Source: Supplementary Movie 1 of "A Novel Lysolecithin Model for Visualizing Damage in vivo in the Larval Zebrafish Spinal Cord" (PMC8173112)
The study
The authors inject lysolecithin, a demyelinating agent, focally into the spinal cord of living, anaesthetised 4–6 dpf zebrafish larvae and film the responses of glia, myelin, axons and phagocytes.

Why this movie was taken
To follow oligodendrocyte lineage cells after injection. Larvae are Tg(sox10:nls-eos), 4 dpf, with nuclear Eos in sox10+ cells (oligodendrocytes and their progenitors); nuclei look yellow to orange here, which the caption does not explain. Blue marks the lysolecithin-injected region (the injection mix contains Dextran-647). The two panels are overlapping regions of the cord; the right edge of the left panel is the left edge of the right panel. Views are presumably lateral, anterior left, dorsal up, as in the figures. Pink arrowheads and a green dot were added by the authors to point out cells. Spinning disc confocal, every 8 min, stated as 2 to 10 h post-injection, played at 10 fps; the file's 134 frames are more than this implies, and the first and last frames show different blue patterns, so it may hold more than one sequence (unsure). Scale bar 25 µm.

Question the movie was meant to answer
What do sox10+ cells in and around the injected region do in the hours after lysolecithin injection?

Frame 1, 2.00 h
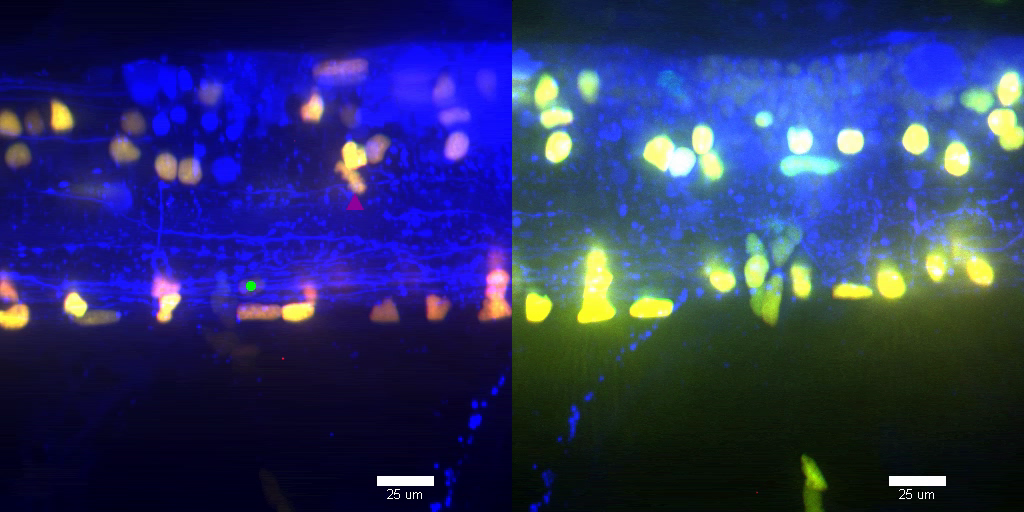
This is the spinal cord of a 4 dpf zebrafish larva, where oligodendrocyte progenitors divide, migrate and extend processes that sample axons, and some mature into oligodendrocytes that wrap those axons in myelin. Nuclear Eos marks both stages, so it shows where cells are and whether their nuclei are intact, but not their processes or sheaths. Lysolecithin inserts into lipid membranes and disrupts them; the experiment asks whether sox10+ cells die, move or persist around the injection.

Most sox10+ nuclei look smooth and compact, in a looser dorsal population and a ventral row beside the longitudinal tracts, where some are flattened along the cord. The dorsal cell at the arrowhead differs: just below a compact, bright nucleus lies a narrow, ragged-edged bar of Eos. A condensed chromatin plate seen edge-on in a dividing progenitor would look like this, but so could a dying nucleus or a cell squeezing past its neighbour, and a single frame cannot choose. The green dot marks a faint nucleus just dorsal to the ventral row, whose fate is open.

Dextran has reached long axon-like fibres, rounded dorsal cell bodies and many small puncta, so the injected mix has spread through the cord. The filled bodies are probably neurons with leaky membranes or dye uptake; the puncta could be vesicles, axonal swellings or debris. A beaded trail leaving the cord ventrally probably follows a motor nerve.

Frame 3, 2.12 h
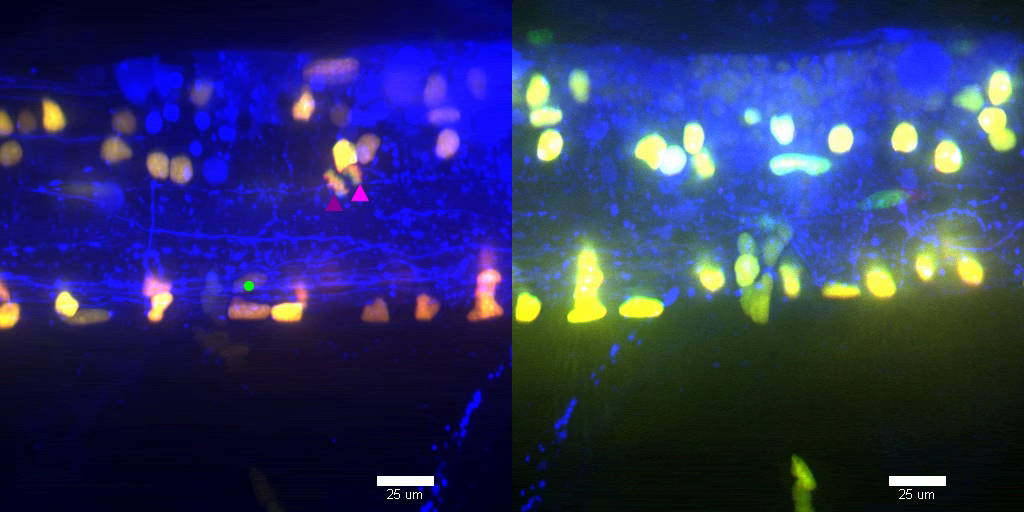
The sox10+ cell beside the arrowhead in the dorsal cord now looks like a progenitor dividing. Its narrow, ragged Eos bar, just below a compact nucleus, has become two separate pieces lying side by side, their centres about 9 µm apart, and the authors now mark each one. That fits one chromatin plate splitting into two sets at anaphase, with some Eos probably still associated with the chromatin; the compact nucleus beside it is probably a neighbour. Apoptotic fragmentation would more likely give several rounded pieces of unequal size, but only intact daughter nuclei re-forming would settle it. If so, this cell stays healthy enough to divide despite the lysolecithin nearby.

Just beyond the brightest dextran haze, a dim, spindle-shaped nucleus appears between the dorsal and ventral populations where none was visible before, with its two Eos signals offset along its length, suggesting it moved between exposures. It could be a fast migrating cell, but its identity and depth are uncertain. Most other nuclei remain intact and in place.

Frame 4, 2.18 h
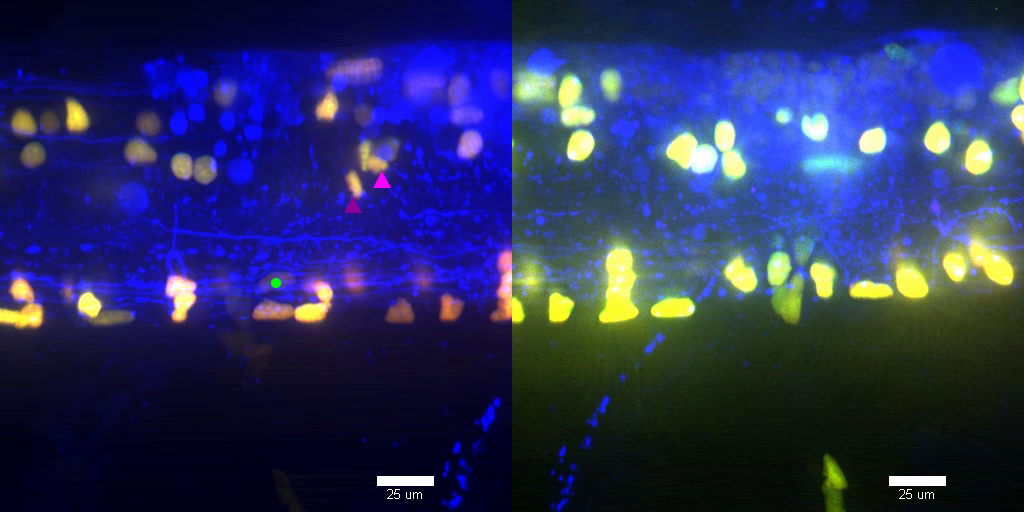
The dividing progenitor in the dorsal cord is separating its two chromatin sets, which supports mitosis over death. The marked Eos bodies lie about 13 µm apart, up from about 9 µm, beyond the shift shared by the whole cord. The ventral one is a single smooth, narrow bar, as expected of condensed daughter chromatin in late anaphase or telophase, but neither daughter has yet rounded into a normal nucleus. The whole cord jumps 10 to 14 µm along its axis in this step while several nuclei blur and others sharpen, so the field and focal plane were probably reset, and more time than one step may have passed. The compact neighbour dims and narrows with that change, which a depth shift explains without any injury.

The spindle-shaped cell beyond the haze is no longer visible. It may have migrated on, but the same depth shift could hide it. The faint nucleus under the green dot persists, and most bright sox10+ nuclei stay smooth and keep their neighbours, so I see no clear lineage death yet despite dextran filling nearby bodies and puncta.

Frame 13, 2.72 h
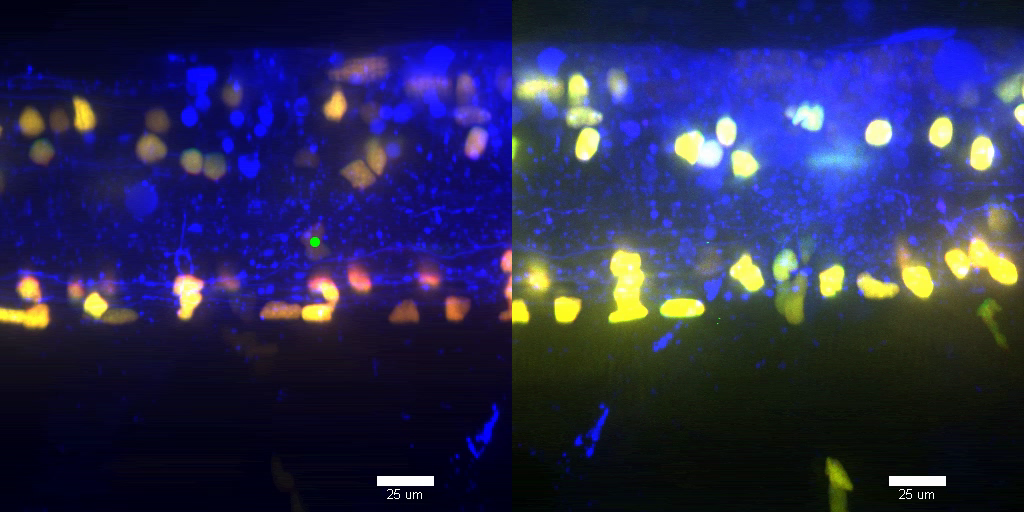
The progenitor in the dorsal cord appears to have completed nuclear division. The narrow ventral chromatin bar broadens into a larger, angular, smooth-edged nucleus, as expected when daughter chromatin decondenses and a nuclear envelope re-forms. Its sister lies alongside, overlapping the narrow neighbour. Neither broke into fragments, which strengthens mitosis over death.

The faint cell under the green dot turns out to be migratory. It edged dorsally at first, then moved about 18 µm late in the interval relative to the ventral row, reaching the mid-cord. This stop-and-go movement suits a progenitor more than a myelinating oligodendrocyte anchored by its sheaths; whether injury attracts it is unknown. Dorsal to it, another faint sox10+ nucleus comes into view late in the interval and holds still, perhaps arriving from another depth.

Axons may be suffering too. The long dextran-filled mid-cord fibre vanishes in one step, leaving puncta along its course while parallel fibres stay sharp. Abrupt axon fragmentation would look like this; sudden dye loss is possible, and a depth change unlikely. The beaded ventral trail gathers into clumps. In the haze, one sox10+ nucleus shifts about 6 µm beyond drift toward a small round Eos body and becomes lobed, which suits a cell deforming as it moves at least as well as a dying one.

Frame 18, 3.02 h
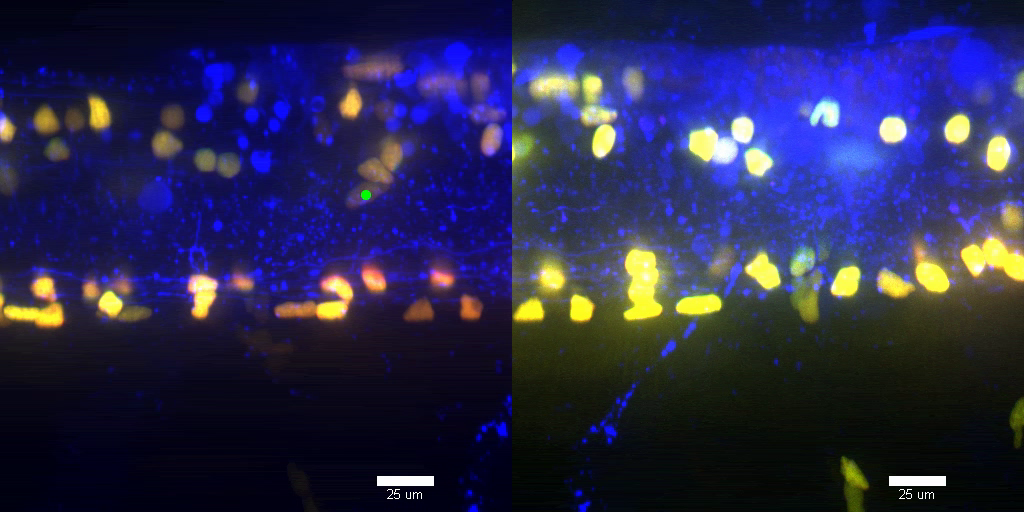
The migrating sox10+ cell under the green dot crosses the cord and stops against the newly divided pair. Its nucleus first stretches dorsally, covers about 16 µm in one step, then keeps station beside the ventral daughter, about 25 µm from where it began this interval and nearly 50 µm from where it was first marked, once drift is removed. Contact with neighbours may have halted it, since contact repulsion helps progenitors space themselves elsewhere (PMC8473979), but it may only be pausing. Both daughters remain smooth and intact.

A second sox10+ cell is migrating as well: the faint nucleus that had come into view dorsal to the first one's path leaves its place, shows offset Eos signals during its first step, elongates, and moves about 12 µm dorsally. Two cells heading dorsally, neither steadily toward the haze, fits ordinary dispersal as well as an injury response.

Ventral to the cord, a slender sox10+ cell also shifts tens of microns further ventrally. Outside the CNS it is probably neural crest-derived, perhaps Schwann lineage.

The lobed nucleus near the dextran haze becomes horseshoe-shaped without scattering, so death remains unproven. The dextran clumps ventrally form a beaded line reaching back to the cord, which supports a motor nerve, though phagocytes could also carry dye there.

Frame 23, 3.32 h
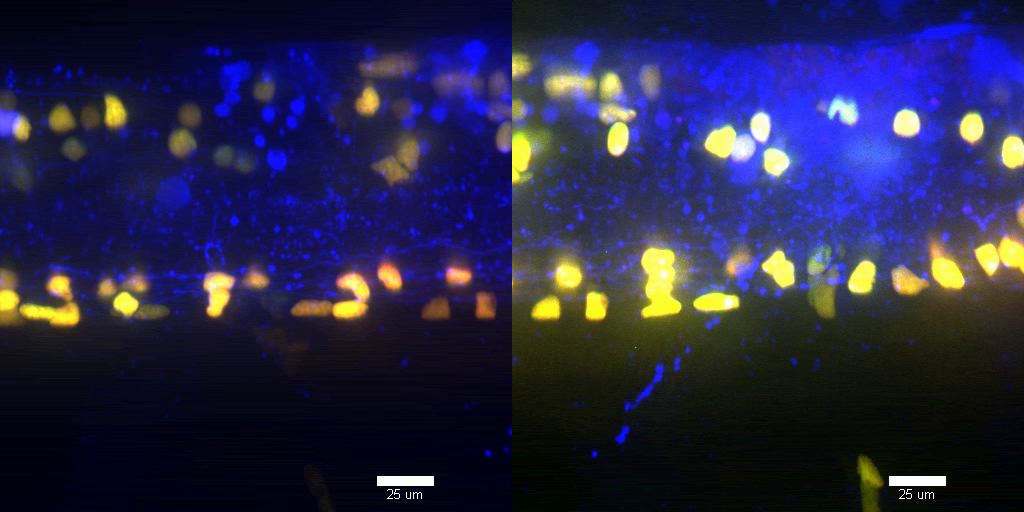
The migrating sox10+ cell has lost its separate outline beside the newly divided pair. Its nucleus dims within one step, then can no longer be distinguished as the authors' dot disappears, while the ventral member of the pair becomes broader and more angular. The cell may have slipped over or under that daughter, moved deeper, or died. No scattered Eos fragments appear, so death is not shown, and my suggestion that contact had halted it now looks weak. Both marked daughters appear to persist, consistent with a completed division. The other faint migrating nucleus climbs about 6 µm farther dorsally, then stops and dims in place.

The horseshoe-shaped nucleus near the dextran haze keeps its odd shape and its area, and slips back about 3 µm. A living cell that is reshaping could look like this, so damage is not shown. The small round Eos body next to it has been fading since the start and is a better candidate for a shrunken, dying nucleus, although focus and the general dimming of Eos in this view also contribute.

Dextran along the presumed motor nerve repeatedly clumps and stretches into beads. That suggests moving cargo, in axons or phagocytes. Elsewhere, most bright sox10+ nuclei remain smooth and hold position once drift is removed.

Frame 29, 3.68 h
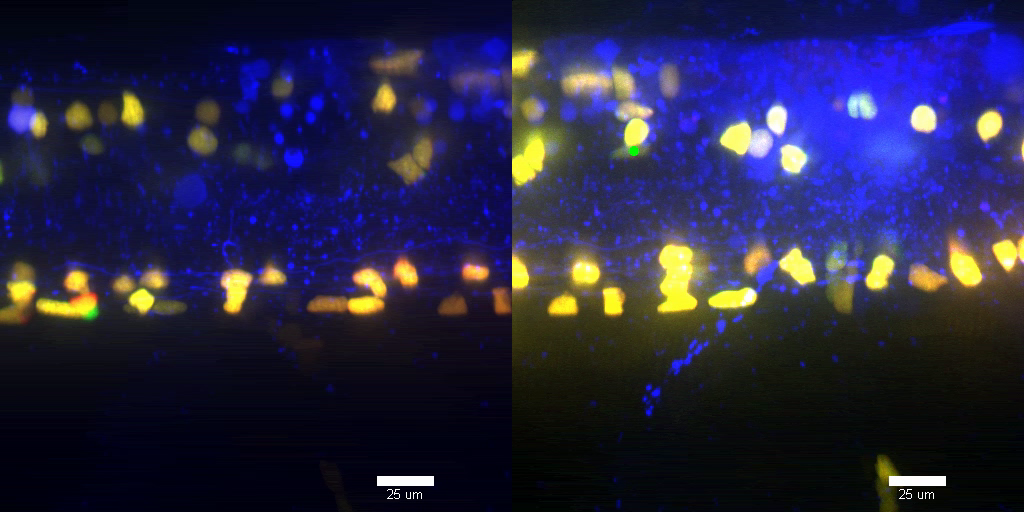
The migrating sox10+ cell survived its encounter with the newly divided pair: a nucleus emerges from the pair's far side, marked again by the authors, and travels on along the cord. My suggestion that it might have died now looks wrong, and it most likely slipped over or under the daughters, although the track has a gap.

Its nucleus at first gains little ground, then stretches with a pointed leading end, and in the next step covers about 22 µm relative to its neighbours. It arrives thin and dim under a bright, intact sox10+ nucleus and stays there. This fits a progenitor extending a leading process and then squeezing its nucleus through crowded tissue. It heads toward the dextran-rich region, but one cell cannot show attraction.

Near the haze, the horseshoe-shaped nucleus closes into two broad lobes that stay joined, with no loss of area and no fragments. Its paleness says little, because Eos dims steadily across this whole view, so damage is not shown. Nearly all other nuclei keep their neighbours. One in the ventral row ends with offset Eos signals, either starting to move or twitching briefly between exposures.

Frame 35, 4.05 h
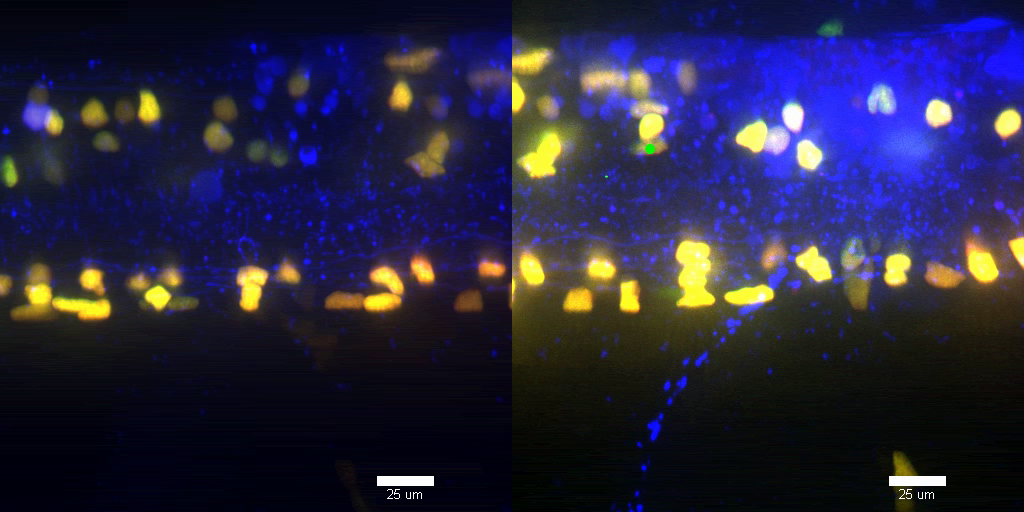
The migrating progenitor has entered a pause. With drift removed, its nucleus keeps its place against the bright sox10+ nucleus, while its dim, one-sided profile becomes fuller and extends to both sides of the authors' dot. The nucleus probably relaxed after squeezing through, although a depth change could also reveal more of it. Resting this long at the edge of the haze gives no sign of a steady pull toward the lesion.

The ventral-row cell with offset Eos signals is back at its old place and shape in the next step, so that was a momentary shift and not migration.

Nearer the injection, a ventral nucleus that was smooth becomes waisted, and the pale one beside it has a dark centre occupied by a dextran punctum. A dye-filled vesicle lying over or indenting that nucleus could explain this as well as early damage could. The dorsal horseshoe nucleus remains one body with two joined lobes.

Dextran along the presumed motor nerve advances from clumps into a beaded line about 40 µm farther ventrally. This fits outward movement along axons, or in phagocytes following them.

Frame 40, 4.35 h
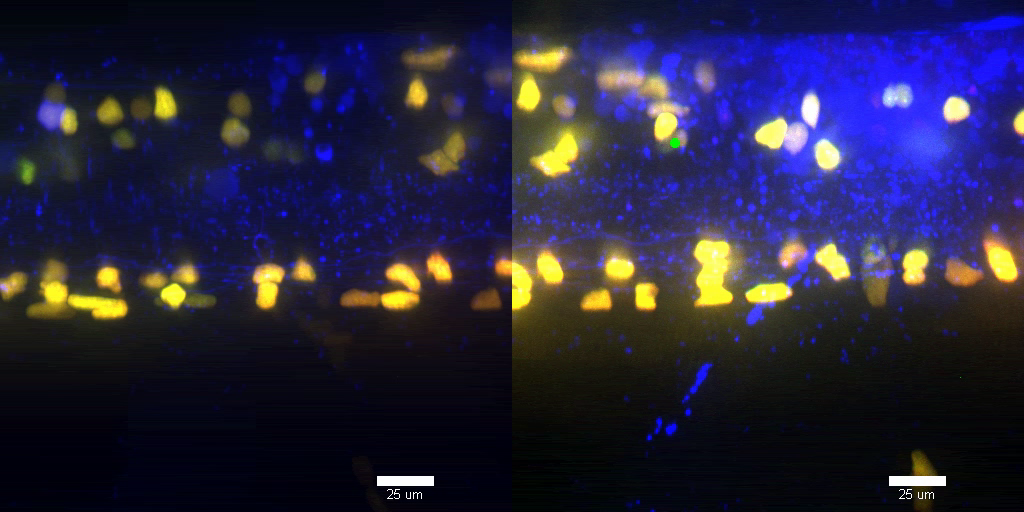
The migrating progenitor is still pausing, with small shuffles. Its nucleus rests against the bright sox10+ nucleus and, after some wavering, shifts from spanning both sides to mainly the side facing the dextran-rich region. It gains only about 4 µm relative to that neighbour, which could be repositioning before another step; a shape or depth change could mimic it.

Near the haze, death is no clearer. The dorsal horseshoe nucleus shows two rounded lobes side by side, but they remain one body. The pale ventral nucleus becomes a speckled rim around dextran puncta, which could be nuclear damage or dye-filled vesicles covering and indenting it; because Eos fades throughout this view, dimness alone is not evidence of leakage. The waisted nucleus beside it persists, and most other nuclei stay smooth.

Dextran along the presumed motor nerve pulls back: its distal end retreats about 30 µm while beads gather into clumps, leaving a gap near the cord. That weakens my reading of steady outward transport; a phagocyte extending and contracting along the nerve now seems at least as likely.

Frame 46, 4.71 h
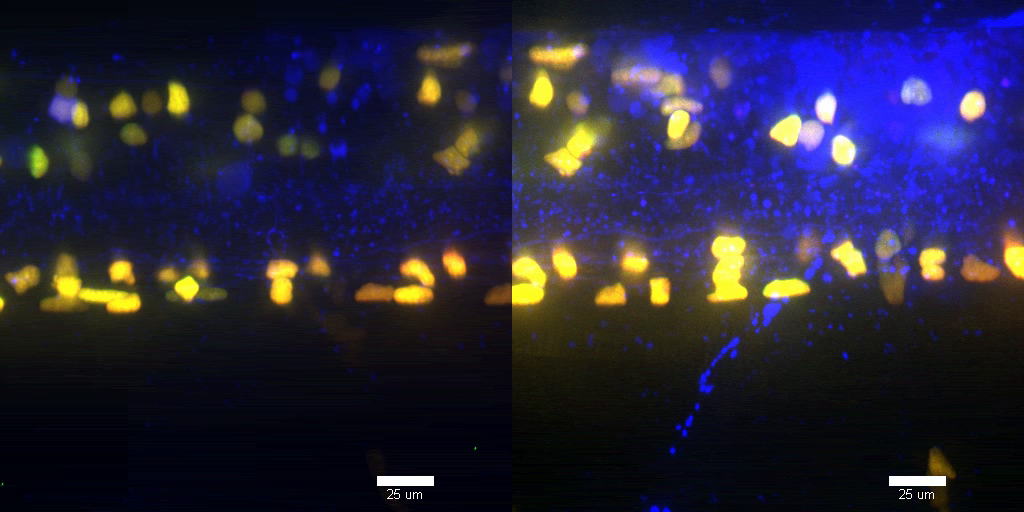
The migrating progenitor is staying put. With drift removed, its nucleus remains against the bright sox10+ nucleus. First a small profile on the lesion-facing side, it spreads around the ventral edge, then fills into a larger, smooth crescent. It probably relaxed and partly rotated, or moved into better focus; it shows no fragmentation, and the authors stop marking it.

Near the haze, the two odd nuclei do not behave like dying ones. The speckled ventral nucleus fills within one step into a rounded, clearly outlined body, still carrying a dextran punctum, and then turns slightly mottled; the dorsal lobed nucleus rounds up without shrinking. Apoptotic nuclei would be expected to condense. A change of depth or an overlapping neighbour could contribute to the ventral one. A neighbouring ventral-row nucleus fades markedly, through Eos leakage or a depth change, while the waisted one persists.

Dextran along the presumed motor nerve extends again: a distal clump appears about 30 µm beyond the earlier end within one step, then beads refill the gap to the cord. This reversal fits a motile phagocyte or bidirectional axonal cargo.

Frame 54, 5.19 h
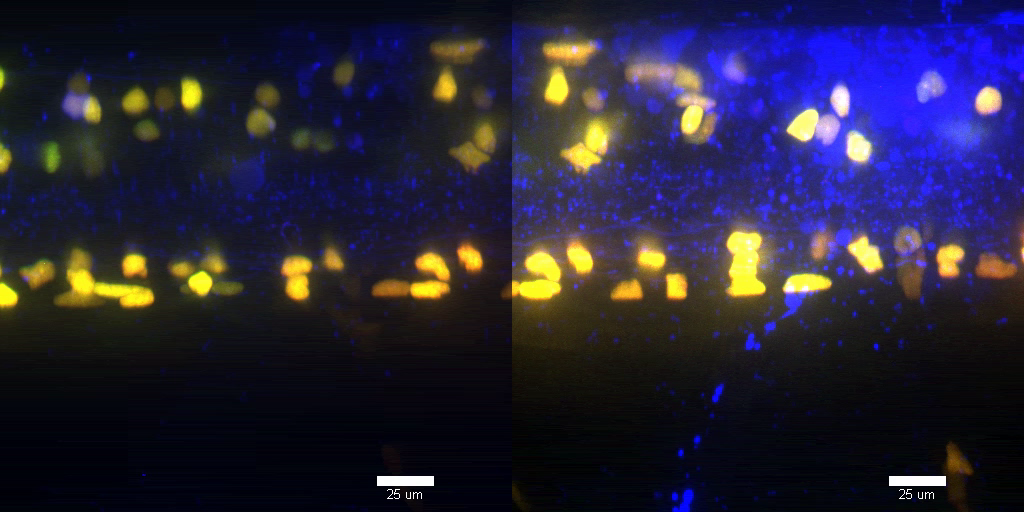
The sox10+ population is largely holding still, with no new nuclear migration or division apparent. Once drift is removed, the former migrating progenitor's nucleus remains a smooth crescent against its bright neighbour. Of the divided pair, the more ventral nucleus goes from ragged to a four-pointed star without shedding fragments, so it may be deformed by crowded surroundings, or overlap another nucleus.

Near the haze, the mottled ventral nucleus briefly loses part of its outline, then ends as a pale ring with a dextran punctum over its dark centre. A vesicle lying on or indenting the nucleus explains this at least as well as chromatin pushed to the rim. The dorsal nucleus is still notched but whole, so neither is clearly dying.

Dextran along the presumed motor nerve first draws toward the cord, leaving a gap of over 50 µm from a distal clump that stays put, then beads spread back into the gap within one or two steps. A single contracting phagocyte now looks less likely than separate moving deposits, in axons or several phagocytes.

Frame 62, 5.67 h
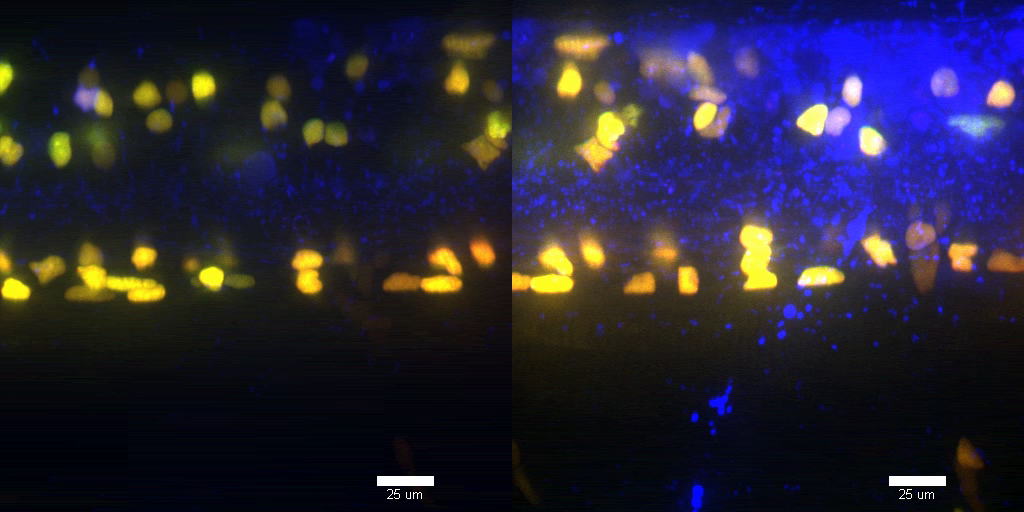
The sox10+ cells mostly hold position, and the former migrating progenitor keeps its crescent nucleus against its bright neighbour. A ragged Eos-bright body sharpens beside the dorsal member of the divided pair, where the compact neighbour lay during the division. Other dorsal nuclei sharpen in the same step while several ventral-row nuclei blur, so that neighbour has probably come back into the focal plane, and no cell need have arrived or fragmented.

Near the haze, the pale ring fills into a rounded body within one or two steps, before that shift, and the dorsal notched nucleus rounds up further, so neither is clearly dying. A long nucleus just ventral to it, blurred for most of the movie so far, also sharpens, now flat along its dorsal edge.

Where the presumed motor nerve leaves the cord, a dextran deposit stays in place while it changes from a compact ball to a slanting rod and back. Its position ties it to the nerve, as dye in axons or in a cell sitting at the exit point. Farther along, dextran forms a nearly continuous line, breaks into beads, then clumps again, leaving gaps while the distal deposit stays put. That again favours separately moving deposits, with their carrier unresolved.

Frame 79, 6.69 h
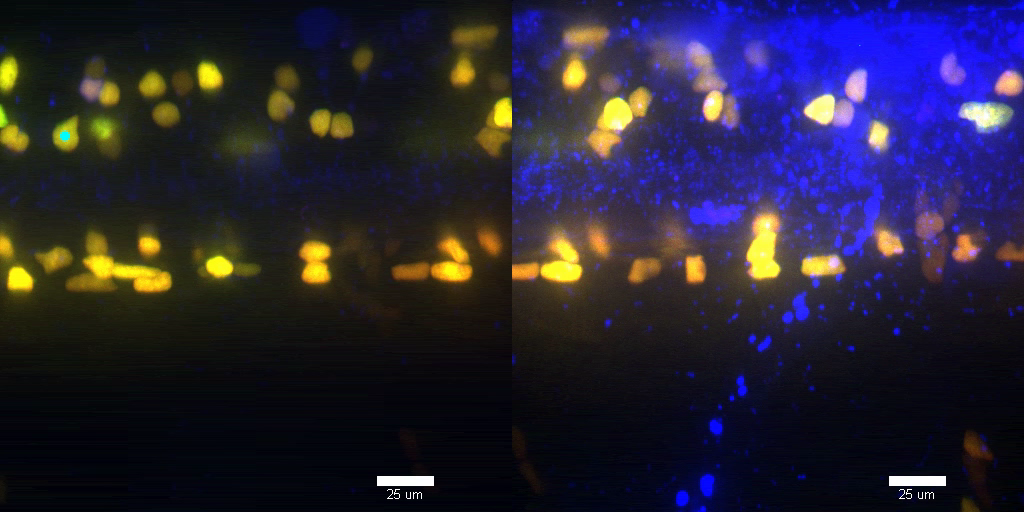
A dextran-laden cell patrols the cord while the sox10+ population stays put. A bright body appears on the far side of the lesion, touches the fixed deposit at the motor nerve exit, then runs about 190 µm away from the lesion along the dorsal side of the ventral row. It turns and within a few steps covers most of the way back, ending beside the bright stack of sox10+ nuclei. Its successive positions form one track, with steps of up to 70 µm. In this study's own mpeg1-reporter larvae, phagocytes run along the same ventral tract in similar steps, so a phagocyte carrying dye is the best reading, though nothing here marks it.

The former migrating progenitor stays against its neighbour. The authors newly mark another dorsal nucleus, which becomes rounder, then teardrop-shaped with a dorsal point, but has barely moved beyond drift. The ragged body beside the divided pair resolves into a smooth nucleus as dorsal cells sharpen and ventral ones blur, supporting a depth shift. In the haze, the long nucleus, a smooth curved rod at the start, is now broad, ragged and grainy: a candidate for damage, though dextran overlaps it.

Along the presumed motor nerve, dextran refills into beads reaching distally, then becomes sparser.

